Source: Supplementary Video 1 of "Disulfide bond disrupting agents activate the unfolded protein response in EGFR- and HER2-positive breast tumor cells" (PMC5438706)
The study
The authors test compounds that break disulfide bonds (DDAs, such as RBF3) on breast cancer cells that overexpress EGFR or HER2, and also examine non-cancer cells. Heart cells are included because an existing HER2 antibody drug, trastuzumab, has cardiotoxicity as a side effect.

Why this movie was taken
It belongs to a set of three films of cardiomyocytes differentiated in culture from human induced pluripotent stem cells, captured after 24 h with vehicle (Video 1, probably this one), 5 µM RBF3 (Video 2) or 20 µM RBF3 (Video 3). Single panel, transmitted light, no fluorescent marker described; colours are not reporters. The text at lower left is a screen-recorder watermark. No scale bar or clock is printed; frame interval and real duration are not given.

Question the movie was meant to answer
What movement, if any, do the cells in this culture show, where, and with what rhythm, for comparison between treatments?

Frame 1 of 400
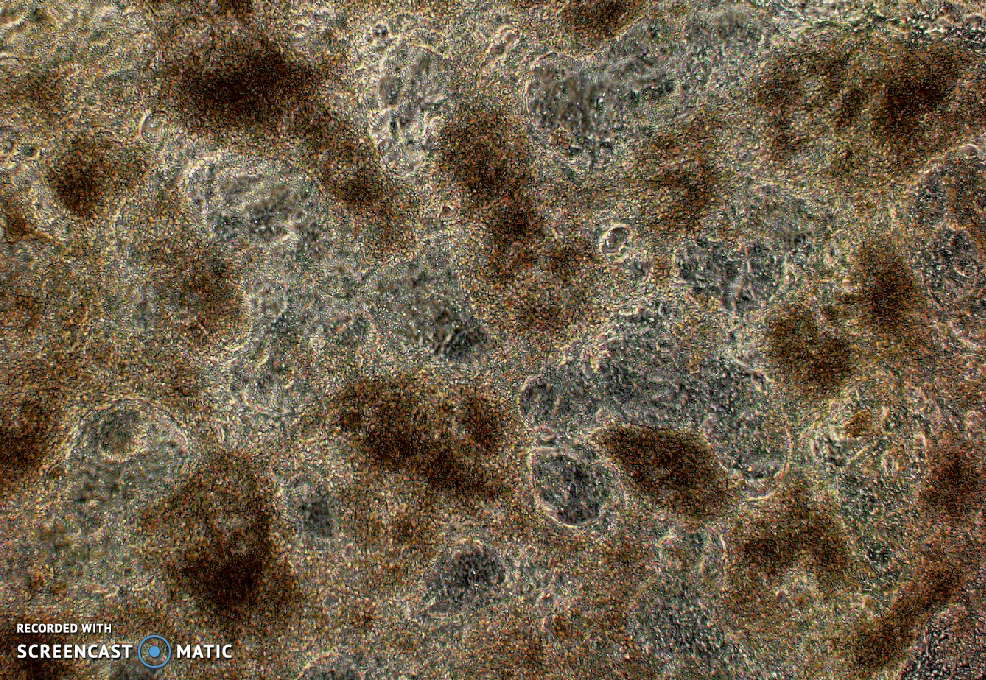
This culture is heart muscle grown from human induced pluripotent stem cells, and it has built a continuous, uneven tissue rather than a flat sheet. Dense mounds, where many cell layers probably block the transmitted light, alternate with thinner areas and with rounded, sharply bordered structures that may be cysts or loosely attached cell clusters. Without a marker, the frame cannot say which cells are cardiomyocytes and which are other cell types that often persist after differentiation.

In such cultures generally, immature cardiomyocytes depolarise spontaneously. Calcium enters through L-type channels and triggers further release from the sarcoplasmic reticulum, letting myosin pull on actin until calcium is pumped away and the cell relaxes. Gap junctions pass the excitation on, so coupled cells shorten together and tug passive neighbours.

The experiment asks whether this contraction survives 24 h of exposure to vehicle or a disulfide-breaking compound. That matters because cardiomyocytes rely on neuregulin–HER2 signalling for survival, a likely reason trastuzumab can harm the heart. The tissue here is confluent, with no obvious bare areas or widespread detachment, but one still image cannot show whether it is beating, or whether it is contracted or relaxed. Cyclic displacement of the mounds and the thin tissue between them will be the test.

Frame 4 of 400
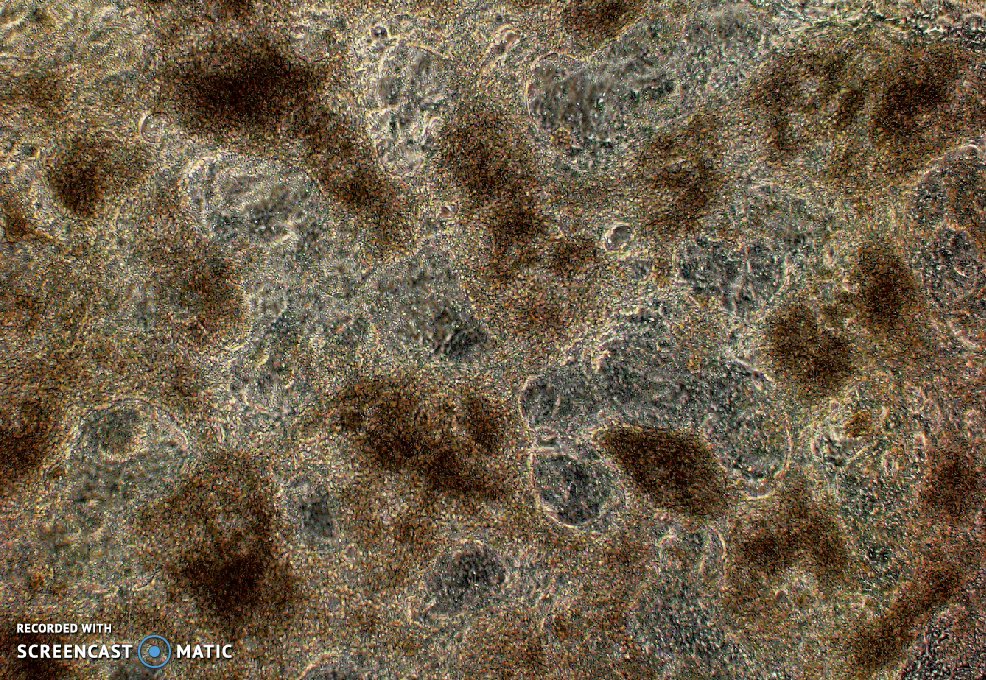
Part of the tissue has probably been tugged between these two moments, most likely by nearby cardiomyocytes shortening or relaxing. The small ring-shaped body beside the central mound has shifted slightly and looks rounder, as if tilted or pulled through focus, and dense patches of the adjoining mound look rearranged. The larger rounded structures below, and the folded thin tissue next to the ring, stay essentially in place. That argues against drift of the whole dish and suggests a local pull, with the ring perhaps carried passively by the cells under it.

Such unevenness would fit contractile cells concentrated in some mounds, with stiffer or non-contractile tissue between them. However, the displacement is small, the dense areas are grainy, and neither a return nor a repeat has been seen. This is therefore a candidate contraction, not yet a demonstrated beat, and its phase and rhythm remain unknown. If it is a beat, the ring should move back and then repeat the excursion.

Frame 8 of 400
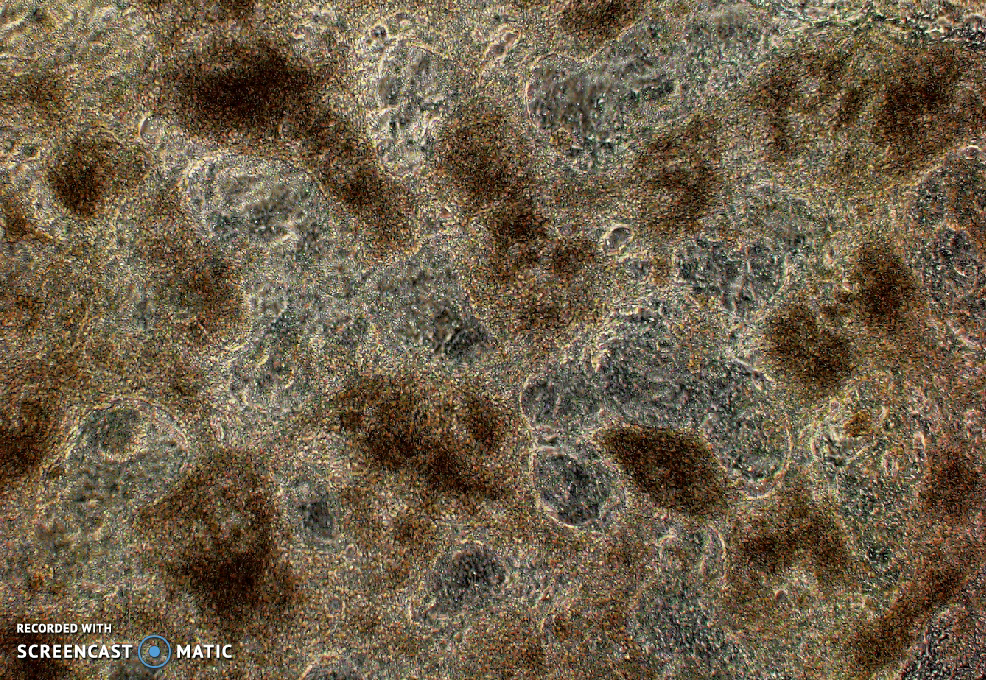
Heart muscle in the central mound is probably relaxing after a brief contraction. The ring-shaped body beside it travels most of the way back toward its starting position, and the dense patches next to it shift and darken slightly. The rounded structures below and the folded thin tissue barely move, so tissue movement is a better reading than drift of the dish.

The excursion is not confined to this mound. The upper mound on the far side, with the small crescent beside it, and the paired mounds beyond the ring also settle back over these frames, whereas the broad mound by the rounded structures stays nearly still. Several contractile regions therefore seem to be relaxing at about the same time, though one shared excursion cannot show that they are electrically coupled.

This reversal is what the beat hypothesis predicted, and it makes slow cell migration an unlikely cause. If this is relaxation, cardiomyocytes would be returning calcium to the sarcoplasmic reticulum through SERCA and exporting some by sodium–calcium exchange, letting cross-bridges detach while titin and stretched matrix recoil. The phase could still be the opposite. One excursion gives no rhythm; a repeat is needed.

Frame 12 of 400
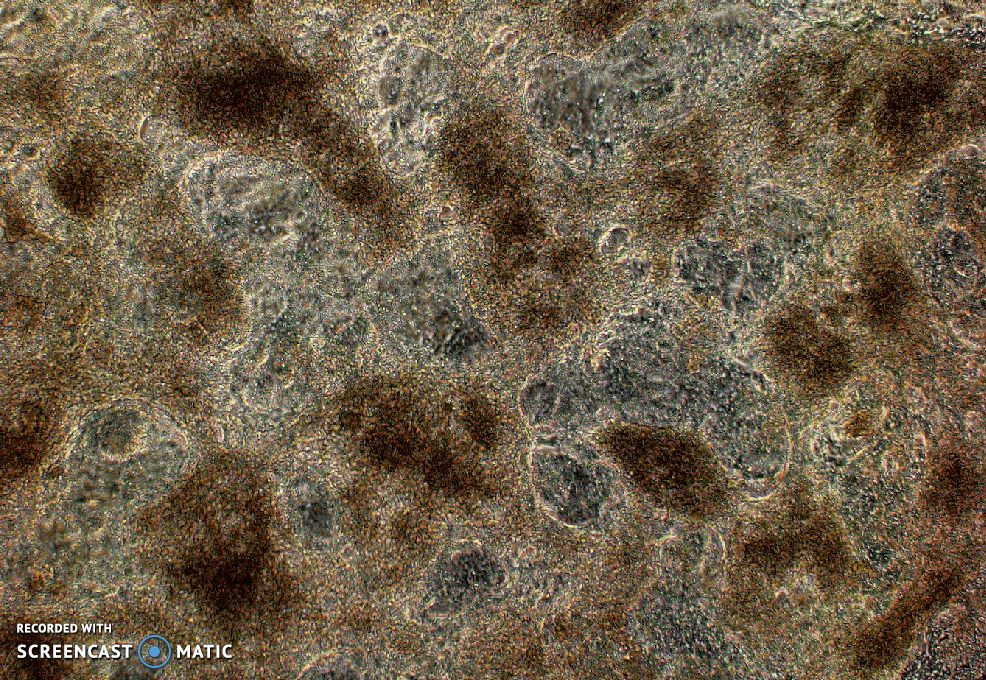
One part of the heart muscle contracts here while another rests. The broad mound by the rounded structures is pulled sharply sideways and reaches its peak displacement at about frames 12–13, slightly farther than the ring moved in its own excursion. The paired mounds beyond the ring start to move at the end of the interval.

Meanwhile the central mound and its ring finish their return and come to rest, and the upper mound on the far side settles too. In the resting regions cytosolic calcium is probably low, few cross-bridges are attached, and pacemaking cells are probably depolarising slowly toward threshold through funny current and spontaneous calcium release. In the broad mound, calcium has probably just been released and myosin is pulling.

The culture therefore does not behave as one sheet shortening at one moment. Slow conduction from a shared pacemaker, or separate pacemakers in poorly coupled regions, would both give such staggered movement, and one pass cannot separate them. A fixed delay on later beats would favour conduction; a drifting one would favour separate pacemakers.

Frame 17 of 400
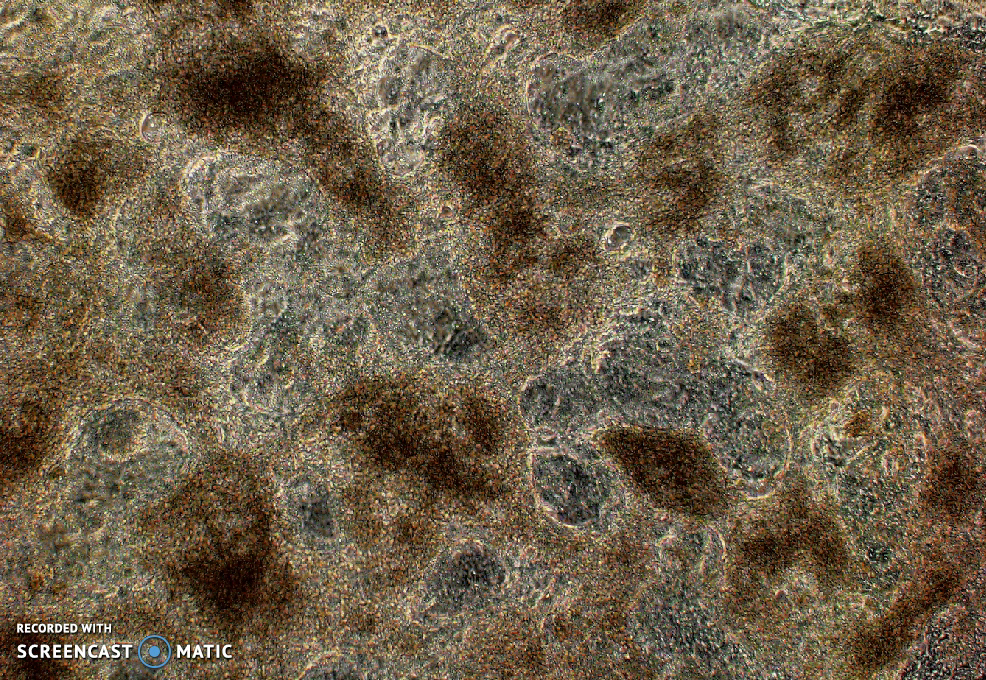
The heart muscle around the ring contracts a second time, the repeat needed to support beating. After several frames at rest the ring shifts abruptly away from its resting place, at about frame 17 and in the same direction as in the first excursion. The two onsets lie roughly 13 frames apart. The large rounded structures move much less, so dish drift is unlikely.

The regions move in sequence. The broad mound by the rounded structures is relaxing through this interval; the paired mounds beyond the ring peak at about frames 14–15; the upper mound and the crescent beside it shift at about frames 16–18; and the ring follows almost together with that crescent. Rest followed by abrupt movement fits cardiomyocytes reaching threshold, releasing sarcoplasmic calcium and shortening.

The nearly simultaneous movement of ring and crescent could mean that gap junctions link them, but passive traction, or two pacemakers that happen to coincide, would look the same in one beat. One interval does not establish a regular rhythm, and a rate needs the missing frame interval.

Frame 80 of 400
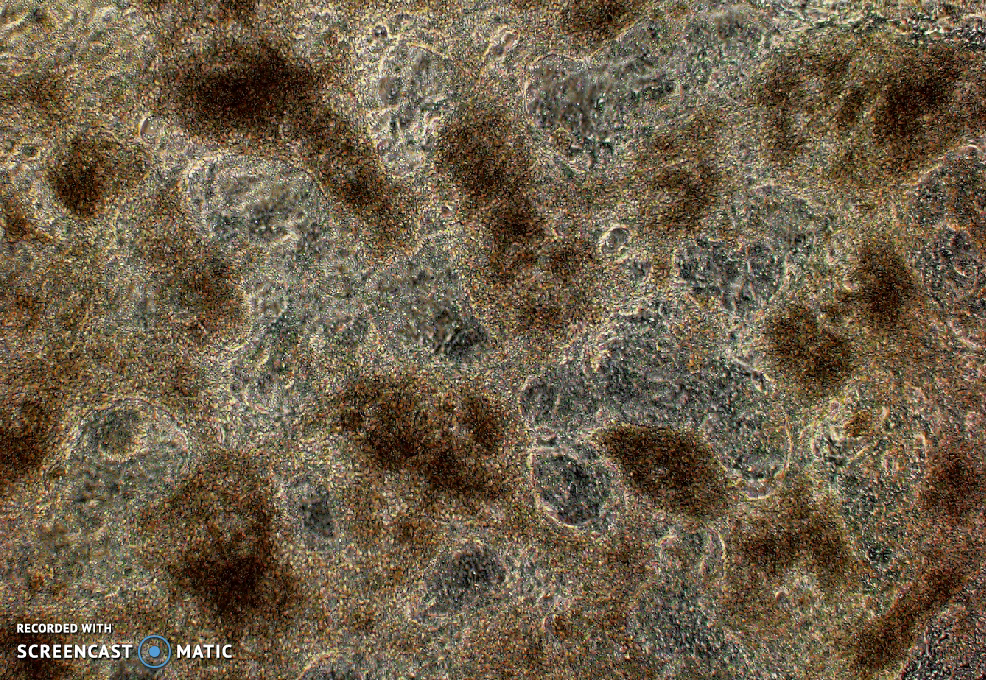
The heart muscle is beating, but its regions do not share one rhythm. The ring beside the central mound peaked at about frames 19, 40, 56 and 70 and is now at rest. Its intervals were therefore about 21, 16 and 14 frames: it made no full excursion near frame 30, when the paired mounds beyond it and the broad mound by the rounded structures both contracted. The paired mounds kept a cycle of about 14 frames, the broad mound about 15.

The skipped excursion suggests that excitation sometimes fails to reach the central mound, or that this mound has its own less regular pacemaker. The delay between sites also changes. The crescent beside the upper mound moved with the ring at frame 17, but in the latest cycle it peaks about 4 frames after it, so the two are not tightly coupled.

In the latest cycle the ring's displacement is brief and the rest longer, so the displaced state is probably the shortened phase. Recovery implies that cardiomyocytes repolarise and clear calcium between beats, without sustained contracture. The mounds and rounded structures keep their borders and attachment.

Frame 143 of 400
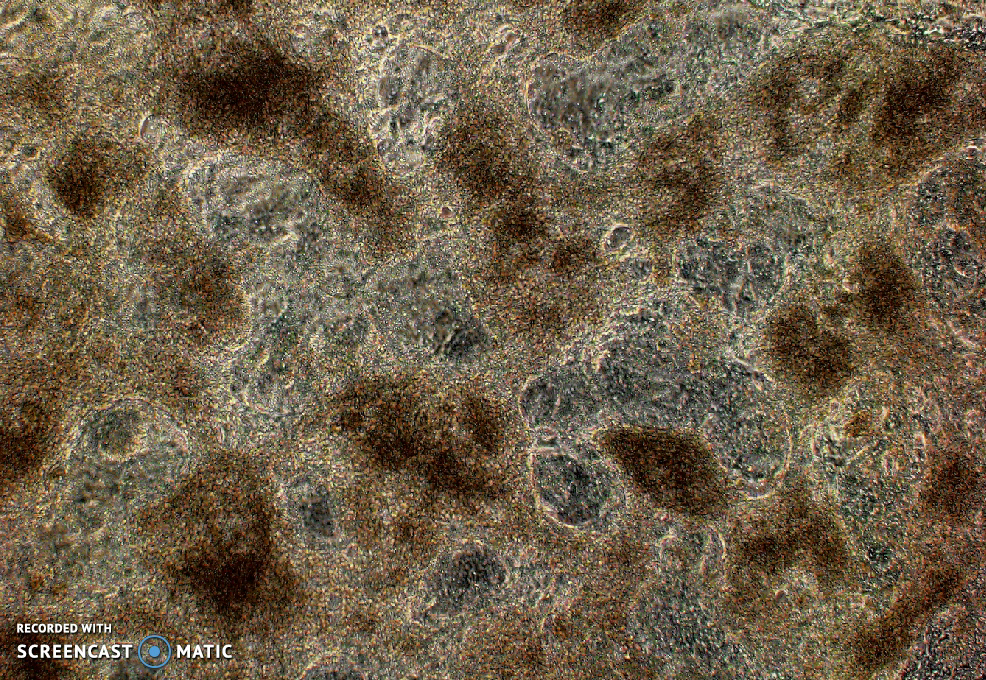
The heart muscle keeps beating with undiminished movement, and the regions keep different rhythms. The paired mounds beyond the ring contract about every 14 frames. The broad mound by the rounded structures takes about 16, so it falls steadily behind them.

The central mound and ring peaked at about frames 86, 110, 126 and 142, with a pause of about 24 frames in which the paired mounds beat but the ring only crept and made no full excursion. After the pause, the ring lags the paired mounds by about 0, 3 and 4 frames on successive beats. A delay that lengthens and resets after a missed beat resembles Wenckebach-type block, in which a poorly conducting junction recovers too slowly to pass every impulse. Movement alone cannot prove this, because neighbouring regions also pull on the ring.

The tissue is now just past the peak of a contraction and beginning to relax, whereas it was near rest before; the different position reflects phase and not remodelling. The crescent beside the upper mound is only beginning its own excursion, about 6 frames behind the ring, so the two sites no longer move together.

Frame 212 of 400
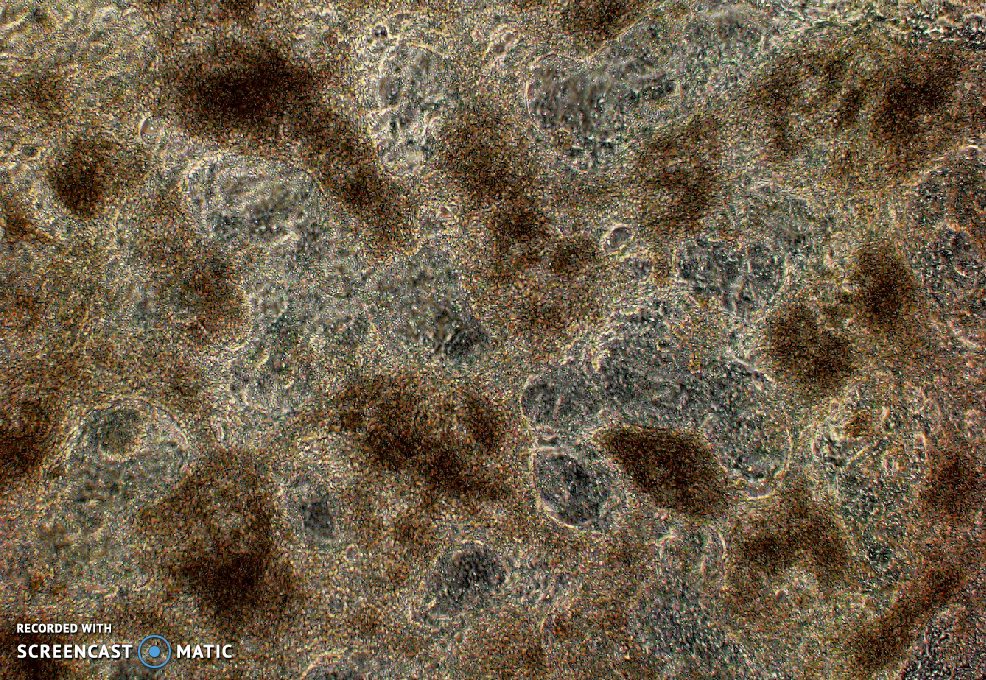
The heart muscle is still beating, but the central mound has again missed a beat. Its ring peaked at about frames 165, 181, 196 and 210, after a pause of about 23 frames since its last contraction. The paired mounds contracted in that pause, at about frame 153, and kept their cycle of about 14 frames. Since then the ring has followed them at delays of about 0, 1, 2 and 2 frames. This fits excitation crossing a weak junction, with conduction failing now and then and recovering after the rest, although an independent pacemaker under the ring is not excluded.

The upper mound, with a cycle between 14 and 15 frames, and the broad mound, near 16, beat on through the pause. The pause is therefore local and not an interruption of the recording.

The central mound is now relaxing, just past its peak, at nearly the same phase as in the previous note. The match shows that repeated shortening has left no obvious lasting displacement, contracture or detachment. The large rounded structures move only slightly, so they are probably passive or firmly anchored.

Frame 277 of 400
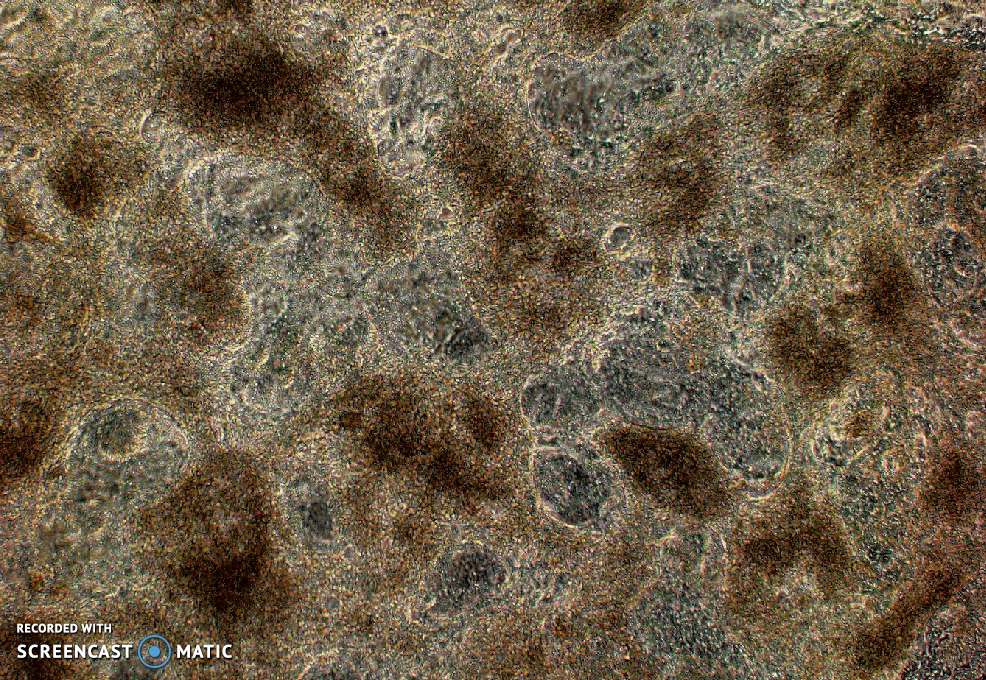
The heart muscle is still beating, and the central mound has just come through another long pause. Its ring peaked at about frames 224, 238, 254 and 275, intervals of about 14, 16 and 21 frames. The paired mounds kept their steady beat near 222, 235, 249 and 264. The ring's delay behind them grew from about 2 to 5 frames before it made no full excursion near frame 264. A lengthening delay followed by a missed beat again fits failing conduction into the central mound.

The outlying striped mound pauses too, from about frame 259 to the late 270s, while the paired, upper and broad mounds contract. The block, if that is what it is, therefore probably affects a territory that includes both.

The central mound transmits slightly more light in its displaced state and darkens again as it settles, as it is doing now. Cardiomyocytes keep nearly constant volume when they shorten, but this gives no sign of the mound thickening at peak; lateral movement or focus may set the density. Attachments are unchanged, and continued return to rest suggests that calcium handling and ATP supply still support contraction, though neither is measured here.

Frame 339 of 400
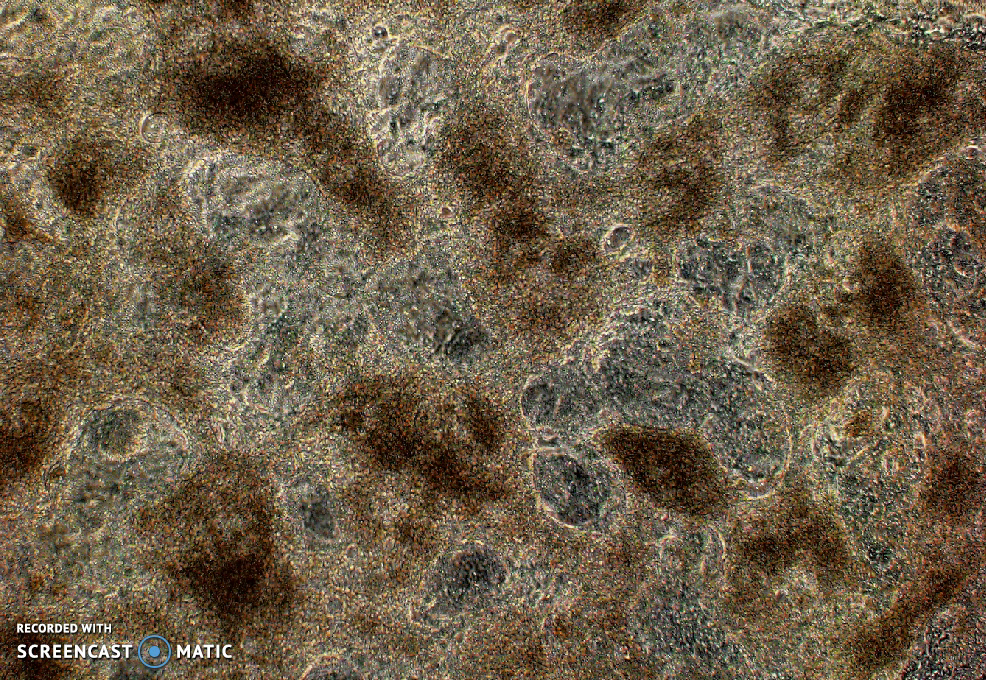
The heart muscle keeps contracting with undiminished movement and no missed beat at the central mound in this stretch. The ring peaked at about frames 291, 307, 322 and 337, a fairly regular 15–16 frames. The last excursion was abrupt and of ordinary size, at about frames 336–338, and the tissue is now relaxing from it.

The paired mounds again run slightly faster, near 291, 305, 319 and 333, so the ring's delay behind them lengthens from about 0 to 4 frames. Such growing delays preceded the earlier missed beats. They would fit either progressively slower conduction into the central mound or a slightly slower pacemaker within it.

The crescent beside the upper mound peaks within a frame or two of the ring through most of this stretch, and both are now settling together. At the previous note the ring led it by about 3 frames, and earlier by 4–6. A delay that changes so much argues against fixed conduction between these sites and suggests rhythms that drift past each other. The broad mound contracts at still other moments, about 8 frames from the ring now. The mounds keep their structure and attachment, without visible contracture or thinning.

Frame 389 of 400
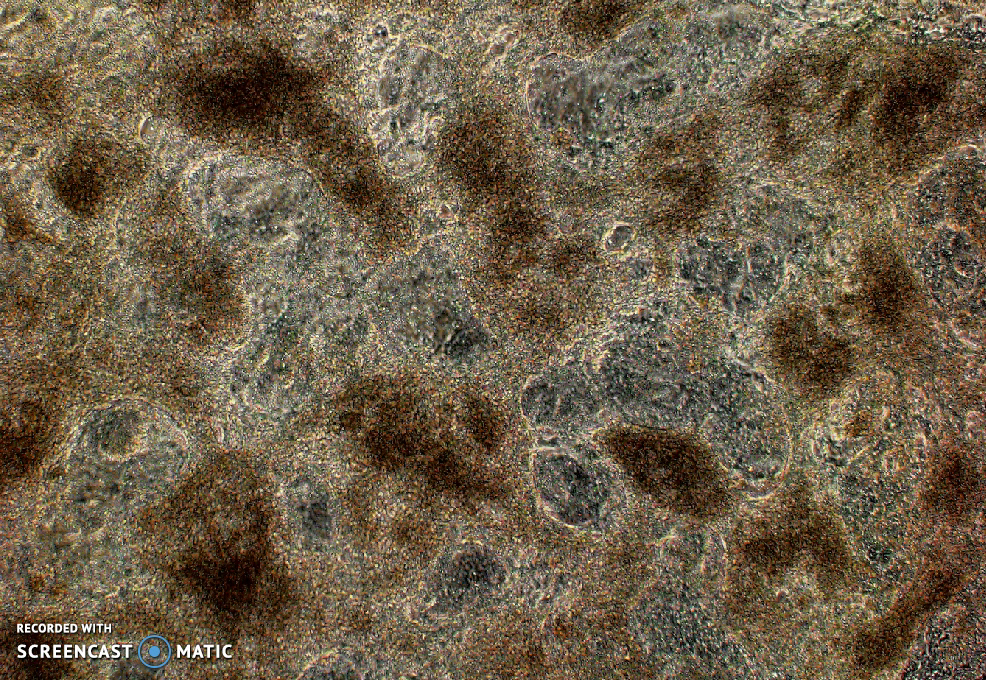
The heart muscle is still contracting at the end of the film, after one more long pause at the central mound. The ring went about 21 frames between its peaks near 337 and 358, with no full excursion when the paired mounds beat at about frame 347. The outlying striped mound paused as well. The ring then peaked near 375 and starts a new excursion now, 14–15 frames later. After the pause it slightly preceded the paired mounds, so its cells may fire by themselves when excitation fails to arrive, as escape beats do; this is a guess from movement alone.

In the last cycle the brief excursion and longer pause still fit calcium-triggered shortening, then relaxation and a slow return to threshold. The central mound is again slightly lighter when displaced than at rest, so the film gives no sign of thickening as it shortens.

The far crescent peaked at about frames 381–384 and is at rest as the ring moves off, whereas both moved together at the previous note. Their relation keeps drifting, as expected of regions with different rhythms. The mounds and rounded structures remain attached, without visible contracture. Without a time scale, beats per minute cannot be inferred.

